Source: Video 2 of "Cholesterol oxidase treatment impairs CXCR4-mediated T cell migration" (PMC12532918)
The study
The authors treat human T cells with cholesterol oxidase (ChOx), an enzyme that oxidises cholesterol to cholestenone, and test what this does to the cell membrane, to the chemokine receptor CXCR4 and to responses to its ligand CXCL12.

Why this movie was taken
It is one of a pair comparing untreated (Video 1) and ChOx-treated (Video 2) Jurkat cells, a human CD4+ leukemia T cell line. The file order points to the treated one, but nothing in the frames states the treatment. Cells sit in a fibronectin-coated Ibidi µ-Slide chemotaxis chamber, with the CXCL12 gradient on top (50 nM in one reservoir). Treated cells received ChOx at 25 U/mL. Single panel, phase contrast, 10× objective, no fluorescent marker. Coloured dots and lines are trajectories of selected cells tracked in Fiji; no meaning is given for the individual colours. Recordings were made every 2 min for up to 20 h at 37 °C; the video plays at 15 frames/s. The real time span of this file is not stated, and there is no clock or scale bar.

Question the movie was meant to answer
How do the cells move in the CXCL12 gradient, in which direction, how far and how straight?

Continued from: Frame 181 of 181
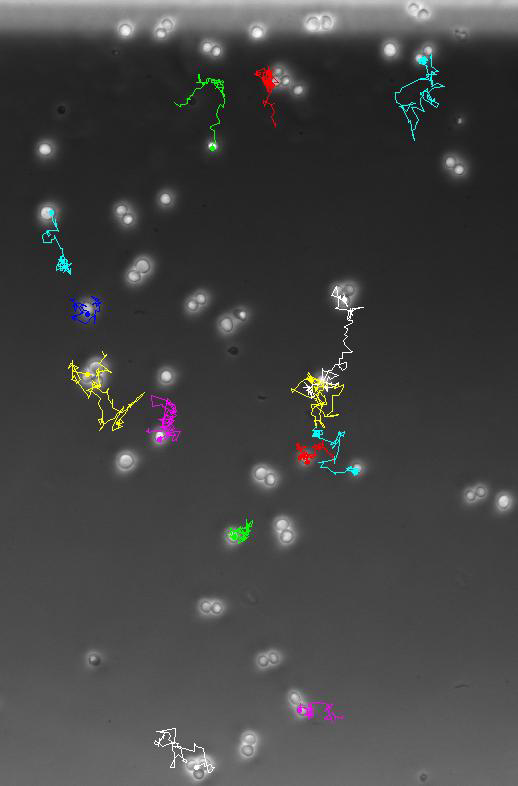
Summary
Jurkat cells crawl when actin pushes out a front and myosin II retracts the rear while integrins grip fibronectin. CXCL12, sensed by CXCR4, should bias where that front forms. Here most cells stay round and weakly anchored, and clear elongation is rare and brief (frames 1–7, 27–42). Times assume one 2-min recording per frame, giving about 6 h in total.

During the first 2 h (to frame 56), cells start, stop and turn: two near-source cells climb and stall while another retreats. That retreating cell later climbs back almost to its starting height (by about frame 136), stalls, and divides at frame 160. One mid-field cell climbs from about frame 56 to 128, then stops against newly divided neighbours. From frame 145, a former climber beside the source retreats, as a second mid-field cell climbs and then stalls.

Throughout, cells divide (at least twelve do), form reversible contacts and pivot as pairs. From about frame 128, small clusters shift as units, and one small cell darkens lastingly, probably dying.

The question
Largely answered for the tracked cells. They move slowly and intermittently, with no common direction. At frame 181, four of fourteen end about two to seven cell diameters nearer the source, five about one and a half to three farther away, and the rest have little net movement along the gradient, so the average is close to zero. Most end within about three diameters of their start; the best climber gains about five between frames 56 and 128. Paths are mostly folded, as frames 100, 145 and 181 show, although marker lag exaggerates zigzags.

The companion recording, most likely the untreated cells, differs: all eleven cells tracked there from near the start end nearer the source, by about six diameters on average, although many paths there also fold. The contrast fits a loss of direction rather than of movement after ChOx. Another lipid treatment, sphingomyelinase, also stops Jurkat cells sensing a CXCL12 gradient in this assay (PMC9315926). But each recording is one field of selected cells, many untracked cells barely move in either, and neither reports cholesterol or CXCR4. Replicates, a no-gradient control and cholesterol add-back would be needed to establish the cause.

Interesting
Sister cells often stay joined. The pair born in the upper left at frame 17 apparently remains together at frame 181, more than 5 h later, while pivoting. This could reflect delayed abscission, adhesion between sisters or simply low motility. I am confident of the persistence, not the cause. Labelled tubulin and a midbody marker, compared with untreated cells, would distinguish these.

Motility is uneven: some cells run several diameters while neighbours barely move. Cell-cycle stage, CXCR4 level or integrin activity could differ. The unevenness is clear; its cause is a guess. A cell-cycle reporter and CXCR4 staining matched to tracks would test it.

Division continues to the end, with cleavage taking only one to three frames. If these cells were treated, cholesterol oxidation did not block cytokinesis, perhaps because cholesterol recovers or enough remains. Division is certain, treatment only likely. Measuring membrane cholesterol over time, alongside division rates in both conditions, would test this.

